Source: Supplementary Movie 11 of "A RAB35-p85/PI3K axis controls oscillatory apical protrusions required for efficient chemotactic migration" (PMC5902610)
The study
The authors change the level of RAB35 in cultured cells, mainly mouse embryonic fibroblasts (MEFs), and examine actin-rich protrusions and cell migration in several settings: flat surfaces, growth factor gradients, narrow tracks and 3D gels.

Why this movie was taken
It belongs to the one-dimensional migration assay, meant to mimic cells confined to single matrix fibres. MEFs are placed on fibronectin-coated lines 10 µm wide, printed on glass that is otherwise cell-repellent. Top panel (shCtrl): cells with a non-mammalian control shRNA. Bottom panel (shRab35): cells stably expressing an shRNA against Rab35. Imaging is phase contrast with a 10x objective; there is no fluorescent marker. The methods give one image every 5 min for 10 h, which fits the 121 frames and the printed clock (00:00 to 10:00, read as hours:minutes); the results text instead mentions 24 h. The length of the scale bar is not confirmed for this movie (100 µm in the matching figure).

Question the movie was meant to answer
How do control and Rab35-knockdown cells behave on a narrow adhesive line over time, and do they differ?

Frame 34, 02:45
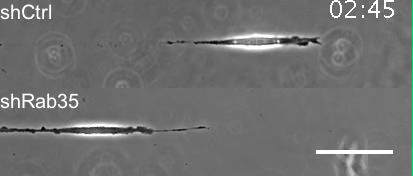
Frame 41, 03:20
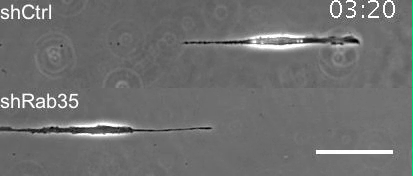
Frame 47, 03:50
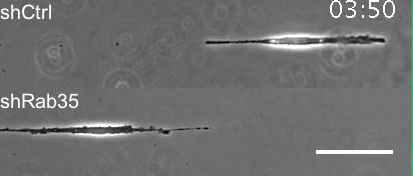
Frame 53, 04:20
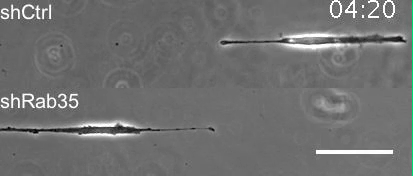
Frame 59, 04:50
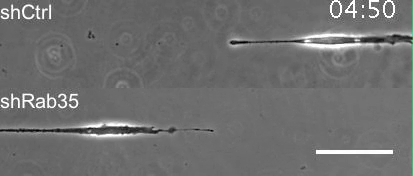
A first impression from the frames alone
Shoulder surges recur roughly once an hour in the knockdown cell. Seen: the shoulder or a compact swelling pushes along the thin process at about 02:45, 03:50, 04:50, 06:00-06:15, 06:50, 08:15 and 09:05, then flattens or falls back. Successive gaps are about 50 to 85 min, averaging near one hour. The notes treat each as an isolated event. Inference: the body may run a slow excitable or oscillatory actin/contractility programme, with each pulse launched from the same place. Established: actin waves in neurites also start at the cell body and travel outward. Caveat: seven events picked by eye, with smaller surges such as 06:30 merged or left out, could look regular by chance.

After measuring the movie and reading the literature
Bulges leave cell body without proven rhythm
In one fibroblast with lowered RAB35 on a narrow track, six clear swellings ran from the cell body onto its thin arm in about six and a half hours; the arm's thickness tends to rise about every 55 minutes, but one cell cannot show that this is a true rhythm.

The tests that would settle this claim, more cells of both genotypes, faster imaging and actin or myosin markers, cannot be run on these files. The measured launches themselves do not pass as regular.

One RAB35-knockdown fibroblast sits on its adhesive line as a spindle with a long thin arm ahead. Enlarged frames show dark ruffled swellings appearing at the leading end of the body, moving onto the arm as knobs or broad sheets, then flattening. Six are clear launches and match six of the first reader's seven times. The 08:15 event is a one-frame knob part-way along the arm.

Gaps between the six are 65, 60, 70, 45 and 140 minutes, no more even than random pulses (p=0.076; 0.45 with a 30 minute recovery). The amount of material on the arm gives a stronger hint: 70 of 80 measurement settings peak at 50-65 minutes. Only 32 of 80 beat simple surrogates, mostly those using a running shoulder baseline. I therefore shuffled the kymograph in time and repeated the whole measurement. Shoulder baselines exceeded all 250 shuffles, one halo baseline reached p=0.024 and another p of about 0.1. Planted pulse trains show that a precise 55 minute clock would have given a far higher peak than that seen; the match is to a train with about 10 minutes of jitter, which on that baseline is also within reach of random trains. The nine averaged peaks are even (CV 0.21), but three are not launches by eye. Duplicate frames, background changes and average drift do not explain the signal.

In the other movie opened, one depleted cell on a suspended fibre also sends swellings along its arms, without a matching interval. The control on the line gave no usable comparison.

The paper's Fig. 6 plots speed, length and turning for this assay, not surges. It reports a 20 minute ruffle cycle when RAB35 is raised, a different assay. The nearest known result I opened is in neurons on stripes, where actin waves leave the cell body at broad intervals averaging 27 or 91 minutes by stripe width, attributed to build-up to a threshold.

My reading is intermittent protrusive waves with a recovery time, about 55% likely; a noisy slow oscillator is about 30%. Cause and mechanism, and any role of RAB35 in the timing, are inference only. The claim covers one cell. It is a modest new case of a known kind.

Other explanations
1. True but noisy slow oscillator, about 55 min (about 30%). For: block-shuffle result on shoulder baselines and halo+5; preferred lag in both halves (0.39 near 60 min, 0.20 near 50-55 min). Against: halo+10 and quadratic baselines not significant; gap of 140 min between clear launches; three of nine averaged peaks are not launches; no repeat in Movie 10.
2. Memoryless random pulses (about 10%). For: halo+10 height lies within planted random trains; clear launches p=0.076. Against: averaged peaks p<0.001, shuffles.
3. Imaging or baseline artefact (about 5%). Checks found no cause, and baseline processing alone does not create the 55 min peak in shuffled data.
Within any of these, contractile squeezing instead of actin-driven ruffling is untested. Sampling every 5 min may miss short surges or alias a faster rhythm; untested.

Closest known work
Nearest: PMC5372798 (opened in passages), actin waves launched from the soma of neurons on adhesive stripes, mean interval 27.1±16.8 min (2 µm) and 91.1±65.9 min (6 µm), explained by build-up to a threshold. Same: body-launched pulses onto a thin arm on a line, similar broad intervals. Differs: neurons, actin imaged, many waves. It also cites fin-like waves in 3T3 cells on nanofibres (Guetta-Terrier 2015, original not openly readable). Left as new: only that such pulses occur in one RAB35-knockdown MEF on a 10 µm line, with a weak 55 min spacing.
PMC13538037 (opened in passages): soma-initiated ARP2/3 oscillation in neurons, 2.6 waves/h; faster, neurons.
PMC7374753 (opened in passages): ruffles travelling along fibre-bound cells at 6.58 µm/min; no hourly interval in the passages read.
PMC4289068 (opened in passages): fibroblast dorsal ruffles every 5-6 min; much faster.
PMC5902610 (source, opened): about 20 min ruffle cycle with RAB35 expression.
PMC5741660, PMC4805541 (abstracts only): actin waves from neurite base to tip.

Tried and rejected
First kymograph used the wrong rows. Fixed-threshold front tracking was brittle. CV 0.11 at a single threshold rejected as selected. Left-right alternation (correlation down to -0.36) and tip advance against surges (r up to 0.32 at 10 min offset) had no significance test and are not claimed. Control halo tracking failed in parts, front-position autocorrelation flat. Fibre control kymograph lost the row when the fibre moved. Planted controls were run on the halo+10 baseline only.

